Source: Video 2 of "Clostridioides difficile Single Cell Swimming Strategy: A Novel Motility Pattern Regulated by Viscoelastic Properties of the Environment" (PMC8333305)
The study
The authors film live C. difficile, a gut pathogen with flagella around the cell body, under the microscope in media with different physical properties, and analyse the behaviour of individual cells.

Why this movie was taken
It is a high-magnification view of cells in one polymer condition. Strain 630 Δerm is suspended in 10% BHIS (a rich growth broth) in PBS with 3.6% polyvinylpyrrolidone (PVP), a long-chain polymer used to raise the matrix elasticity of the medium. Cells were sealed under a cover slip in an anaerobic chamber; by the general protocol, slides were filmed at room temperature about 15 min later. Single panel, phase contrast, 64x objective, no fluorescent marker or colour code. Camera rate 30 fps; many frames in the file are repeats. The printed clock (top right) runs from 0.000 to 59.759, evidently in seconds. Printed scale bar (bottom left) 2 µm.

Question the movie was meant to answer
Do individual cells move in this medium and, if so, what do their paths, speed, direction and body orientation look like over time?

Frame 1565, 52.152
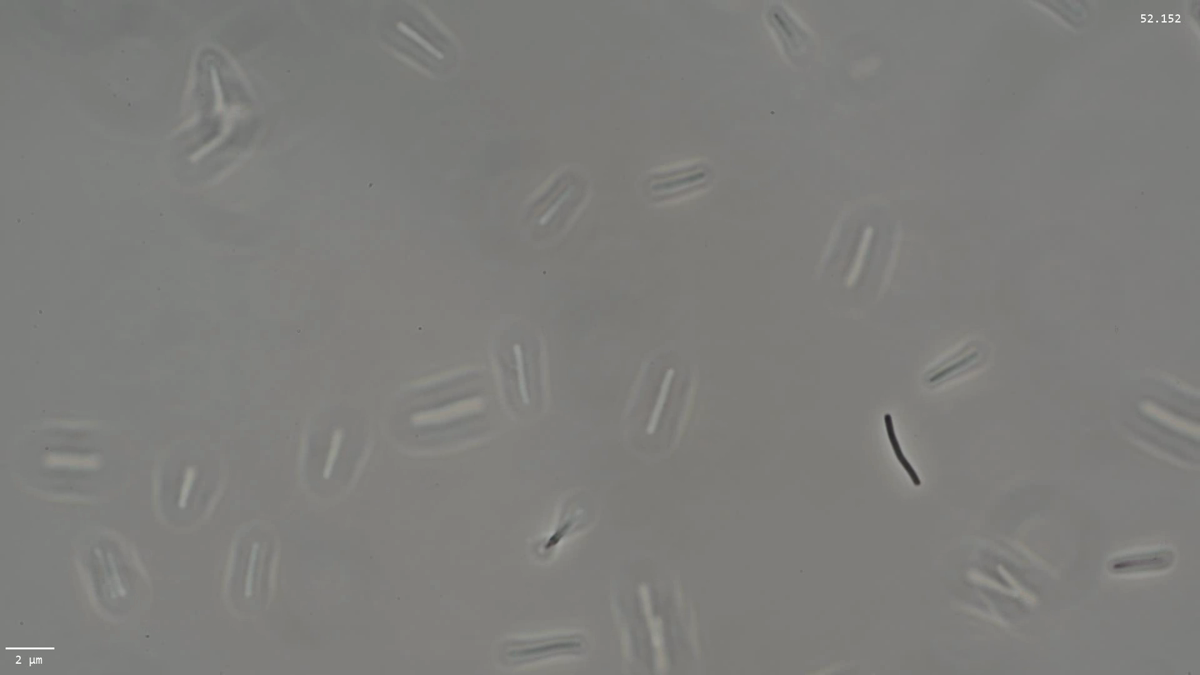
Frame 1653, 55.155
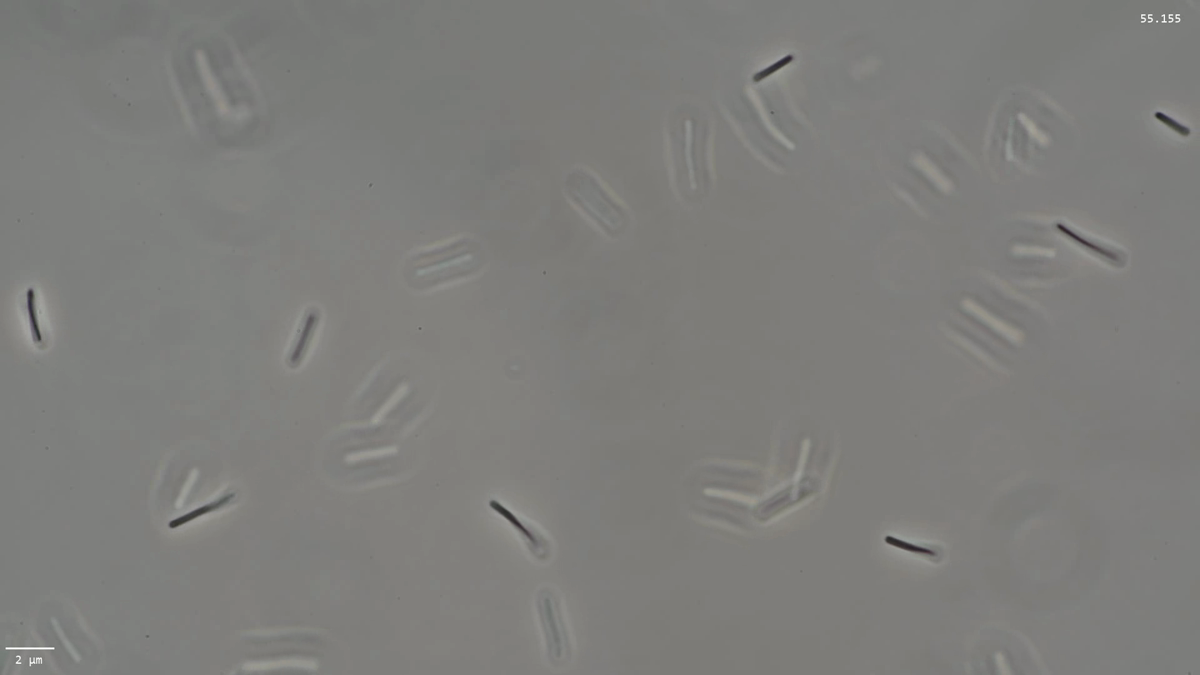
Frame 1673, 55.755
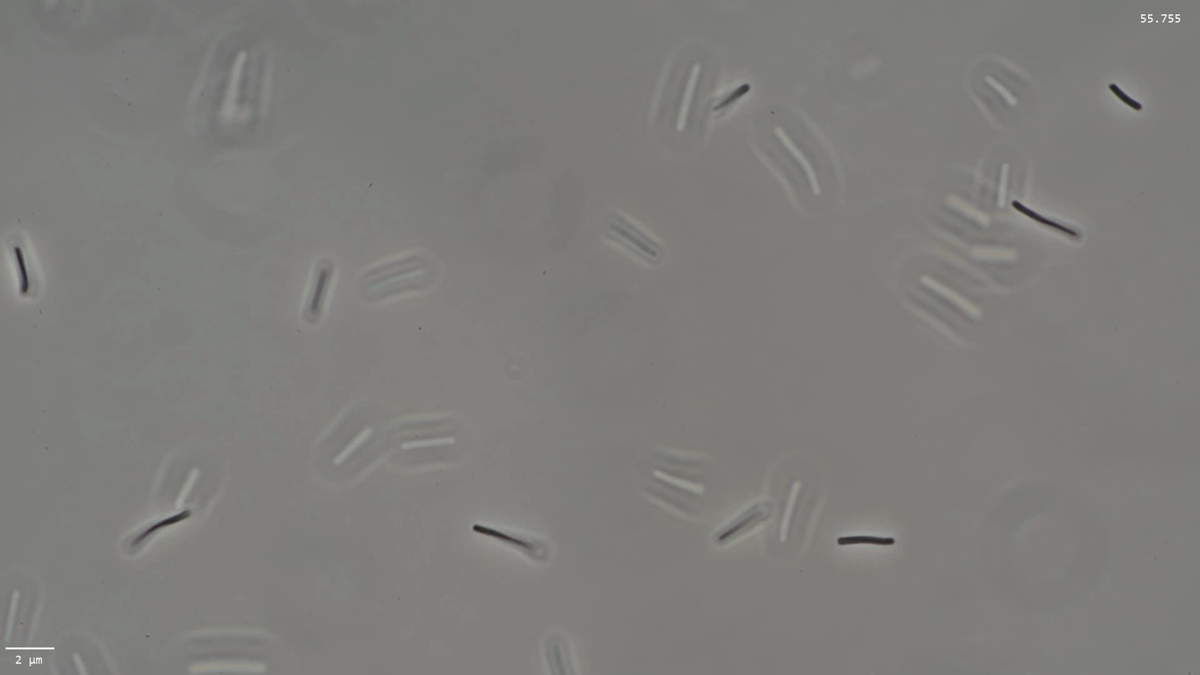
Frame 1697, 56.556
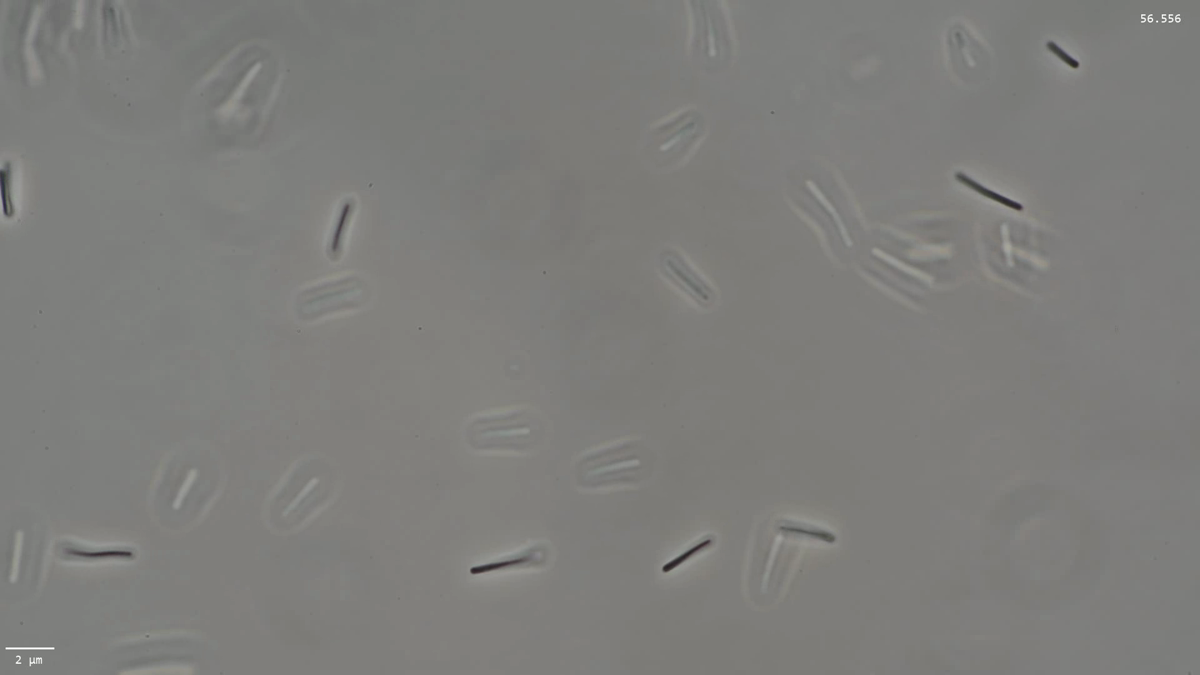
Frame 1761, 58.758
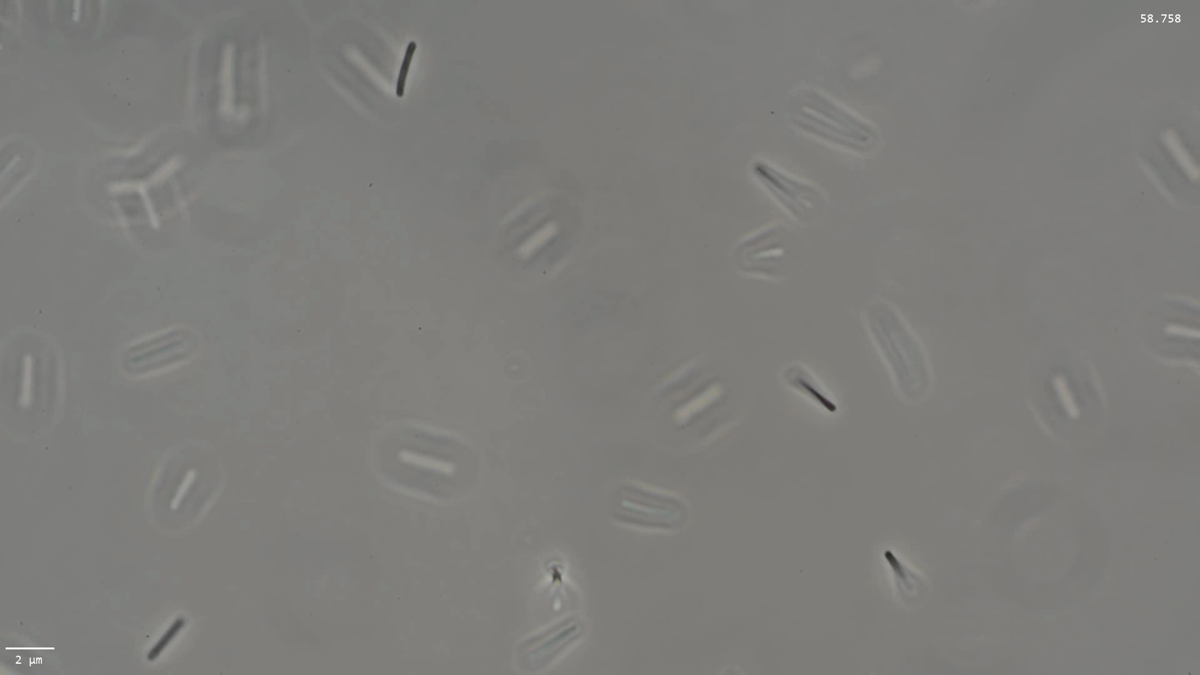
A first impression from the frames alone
A swimmer stops advancing on camera and then turns in place for about 8 s. The rod swims in, stops near 51.6 s, tips end-on, then sweeps its sharp end progressively round in one sense and tips end-on again, staying within a few micrometres. This may be the moment of attachment or trapping. Its visible pole stays near focus, while the two other non-advancing cells are haloed and so lie at a different depth. It may therefore be held at another surface, held by polymer or debris, or be swimming steeply in a tight helix. The final shift of both ends weakens simple one-pole attachment.

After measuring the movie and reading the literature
A swimming gut bacterium stops and pivots
In one filmed event, a swimming C. difficile cell stops with its leading tip at one spot for about six seconds while its body swings slowly round that tip, and the tip then slips about one micrometre.

What cannot be tested comes first: this file has no calibrated depth, no labelled flagella and no mutants, so contact with glass and the nature of the hold are inference. What follows is one event in one cell.

Near the end of the high-magnification movie, a C. difficile rod swims in obliquely from the upper right, tail out of focus, and its leading tip halts at about 51.6 s. A cell swimming steeply in a tight helix could look similar, so I asked what each end does.

The leading pole carries a small defocus ring. From frame 1555 to 1747, 6.4 s, it stays within a few pixels (SD 1.5 and 1.8 px, about 0.07 µm by the printed bar, with a fit confined near hand-placed seeds), while the other end ranges over more than a body length. The free end sweeps 181° in 3.9 s as the body goes from steep to flat to steep. Short backward turns of about 25° and 7° occur in the steep poses. The pole then slips about 1.25 µm in 1.2 s and pauses again. The final shift that troubled the first reader is therefore real, but it follows a clear hold; it speaks for a weak or moving contact, not for firm attachment.

A blind search for places occupied at least six seconds returned this event, the two sites of non-advancing cells, the scale bar and four small hits. Another swimmer, at frames 1255-1350, also tips end-on and turns, but by eye both its ends travel and it departs. One of the two non-advancing cells, upper left, also pivots on one pole for the whole minute, without a steady measured sense. The other does not pivot and shifts once.

I infer that the pole is caught on glass: it lies just past focus, opposite the side of the bright-cored swimmers, in a thin sealed film. Nose-down pushing without a bond, or a clear polymer strand, remains possible.

The paper uses this movie for back-and-forth runs; I found no description of such arrest in the text, Figs 1 and 3 or supplementary text. Figs 2 and 4 were not opened. The three 10x movies opened cannot resolve a pivot, and a rough screen of one found almost no arrests. V. cholerae landing in methylcellulose is the nearest known case; P. aeruginosa spins on an attached pole. I found no filmed landing for C. difficile. This is one clear example of a known kind of behaviour.

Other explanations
1. Nose-down pushing against the wall without a bond: about 15%. For: nose-first arrival, steep early pose, later sliding. Against: from about 55 to 57.5 s the body lies nearly in the image plane while the pole stays put; an unbound swimmer in that pose should move off.
2. Held by a clear polymer strand or debris: about 7%. No debris is visible at the site, but clear polymer would not be seen.
3. Continuous tight 3D helical swimming: about 2%. The cell of frames 1255-1350 tips and turns too, but by eye both its ends travel and it leaves within seconds.
4. Artefact (repeated frames, drift, identity swap): about 1%. Overlaps with other cells occur near frames 1519-1531 and 1621-1639; the ring pole is in the same place before and after the second.
5. Passive turning of a stuck cell: under 1% for a 181° sweep in 3.9 s, though passive rotation in this medium was not measured.

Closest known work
Nearest: PMC8282333 (passages read), Vibrio cholerae landing in viscoelastic 1% methylcellulose: run, linger (paused or tethered), attach; tethered cells circle a fixed point standing or lying (mean 8.5 or 3.0 rad/s), and pilus contacts can switch. Same: a swimmer in polymer is caught at one point and pivots, and the contact later moves. Differs: polar flagellum, labelled MSHA pili, many cells; ours turns at about 0.8 rad/s. Left as new: only the species and its peritrichous flagellation, from one event.
PMC6759568 (passages read): P. aeruginosa pole-attached spinning on glass, 10-13% of attached cells; cites E. coli swimming front pole down.
PMC6855561 (passages read): antibody-tethered P. aeruginosa spin, then stop or detach.
PMC10714722 (passages read): flagellin in C. difficile mucus attachment; washed assays at fixed times, no filmed landing in those passages.
PMC12423643 (passages read): surface dwell times of swimming microbes; no pole pivot in those passages.

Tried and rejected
Blob tracker: merged the rod with passing cells; replaced by ring-pole matching. Loop counting for the upper-left cell: net -0.95 turn over 60 s with mixed signs, so no rotation sense or handedness match is claimed. The lower-left 'stationary' cell is a poor control: between frames 601 and 901 its site shifts by roughly 60 px while a chain passes, so it may have been pushed or replaced, and it shows no pivoting. First 10x analysis gave no output. In the second, turns over 180° were 3 of 28 confined tracks at 3.2% PVP, 5 of 598 at 6.4% and 30 of 217 at 0.4%; unvalidated, mixed with jitter, not used. No matched pole fit was run on the frame 1255-1350 swimmer; that comparison is by eye.

